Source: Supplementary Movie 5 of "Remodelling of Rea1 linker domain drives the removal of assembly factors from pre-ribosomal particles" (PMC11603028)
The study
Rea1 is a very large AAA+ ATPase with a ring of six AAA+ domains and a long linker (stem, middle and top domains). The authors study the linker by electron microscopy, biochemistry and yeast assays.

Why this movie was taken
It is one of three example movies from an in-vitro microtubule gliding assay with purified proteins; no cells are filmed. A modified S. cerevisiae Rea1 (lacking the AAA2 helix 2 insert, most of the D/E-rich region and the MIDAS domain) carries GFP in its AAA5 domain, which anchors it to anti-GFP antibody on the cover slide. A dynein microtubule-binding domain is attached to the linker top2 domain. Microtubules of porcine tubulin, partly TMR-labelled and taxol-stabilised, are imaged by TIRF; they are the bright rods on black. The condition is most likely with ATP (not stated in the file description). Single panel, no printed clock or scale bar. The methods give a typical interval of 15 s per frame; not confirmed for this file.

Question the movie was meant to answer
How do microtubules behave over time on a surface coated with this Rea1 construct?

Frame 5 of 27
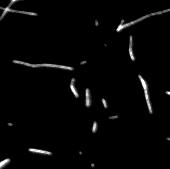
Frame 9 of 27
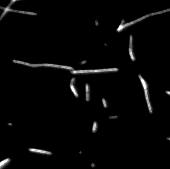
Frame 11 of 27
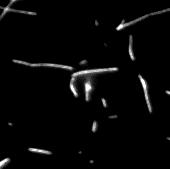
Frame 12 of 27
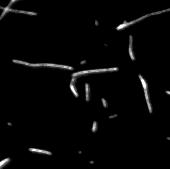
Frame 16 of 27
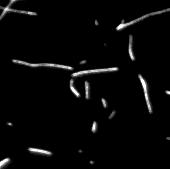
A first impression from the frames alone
One short rod moves along its own axis in bursts, while equally short neighbours do not move. Seen: the rod keeps its length and shifts lengthwise in one net direction in frames 5-9, 12-16 and 22-23. It pauses between bursts and shows one small backslip after frame 10. Net travel is somewhat under half its length, and the two bright fragments beyond it stay put, so drift cannot explain it. Known: the dynein handle carries no dynein motor, so powered transport would have to come from Rea1's linker. Inference: a few cycling linkers working against stuck ones would give bursts, and one-dimensional diffusion on weak tethers could give the same trace. The neighbours' immobility suggests that local Rea1 composition, not rod length alone, sets mobility.

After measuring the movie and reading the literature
Showcased microtubule moves in fits and starts
The short microtubule that creeps lengthwise in stops and starts is the paper's own example of Rea1-driven gliding; its unevenness is real and not described there, but no control movie is available to show whether it is powered.

What cannot be settled comes first. Whether this motion is powered needs the same tracking on microtubules without ATP, with AMPPNP and without the microtubule-binding domain. No such movie is supplied, so cause is untested here.

The rod is the gliding event Movie 5 was made to show; Fig. 5d, bottom row, marks it with an arrowhead. Its movement is real. It keeps its length and shifts about half of it lengthwise, 8.1 px. It is still in frames 1-4, advances in 5-10, slips back to 13, advances to 15, rests to 21, and jumps at 23. Of eight large steps, seven are forward. Drift stays under 1 px. Two details in the first reading were wrong: there are three backslips, and the still fragments are half the rod's length while another fragment swings. Their stillness therefore says nothing about local Rea1 composition, especially as the paper counts only 5.6% moving.

The unevenness is more than noise. Steady gliding with plausible localisation error cannot give the largest step of this rod or of the featured rods in Movies 3 and 4, three of three. But uneven is not the same as paused. Compared with a biased random walk, an excess of near-zero steps appears only in this rod (p=0.003), weakens to 0.055 without the still opening frames, and is absent in the other two (0.44, 0.27). Large steps do not cluster significantly in time. Dynein-driven microtubules have few near-zero steps in seven of eight tracks; the eighth has as many as this rod. Speeds and motor densities differ, so the contrast is suggestive only.

Is travel directed? An unbiased walk of the same step size covers the observed distance in 1.3-3.8% of runs for each rod, but the authors chose rods that travelled. This rod's exponent, 1.37-1.53, is reached by 4-6% of random walks and by 22-37% of those in the top tenth for net travel. A nearly still microtubule in the dynein movie gives 1.66. Published guidelines likewise warn about short tracks. The exponent is therefore weak evidence for a single rod. The paper's better evidence is that none of its three controls showed moving microtubules; a reviewer's worry about selected diffusion was answered that way. A looser tether state existing only with ATP remains possible.

Conclusion: an authentic, already published event. What is left is its uneven course, which fits rare strokes against static links and equally fits biased or selected sliding.

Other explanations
1. One-dimensional diffusion on weak tethers, selected for large net travel (about 25%). For: backslips, no step autocorrelation, exponents and pauses that random walks can match. Against: no moving microtubules in three control conditions. An ATP-loosened diffusive state is not excluded: static falls from 92.1% to 28.1% when ATP is added.
2. Relaxation after a tether breaks (about 10%). For: the rod turns from 82.8 to 87.2 degrees between frames 4 and 5 as travel starts, and slows (mean |step| 1.11 px in frames 4-10, 0.38 later). Against: renewed advances at 13-15 and 22-23.
3. Flow or a push from the hooked microtubule (about 4%). Against: neighbours stay; the hook touches only at frame 24, after nearly all travel.
4. Tracking or drift artefact (below 1%). Against: both ends agree, length is constant, drift under 1 px.

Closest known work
PMC11603028 (source, opened in passages): same rod and same claim of directed gliding. Left over: the unevenness within an event, which I did not find described.
PMC4334513 (opened in passages): exponents from short tracks depend on lag range and can be inaccurate; same caution, no gliding or event selection.
PMC6510761 (opened in passages): kinesin gliding against motor density, motors detaching and reattaching; different motor, no stop-start creeping in the passages read.
PMC6286127 and PMC12937800 (search openings only): Rea1 structure; pause-and-run cargo transport.
Searches were few, so absence in print is not established.

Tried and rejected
Drift: under 1 px, rejected. Repeated frames: none. Frame 11 blob: removed. Steady gliding blurred by noise: rejected by largest step and by residuals in 3 of 3 rods. Failed attempts: first script; Movie 4 reference lost, so raw positions used and the drift-corrected version not trusted; first dynein tracking, redone in a check. Movie 6, opened, is structural. The required 2 min static period cannot be checked: only frames 1-4 precede motion, about 45-60 s.

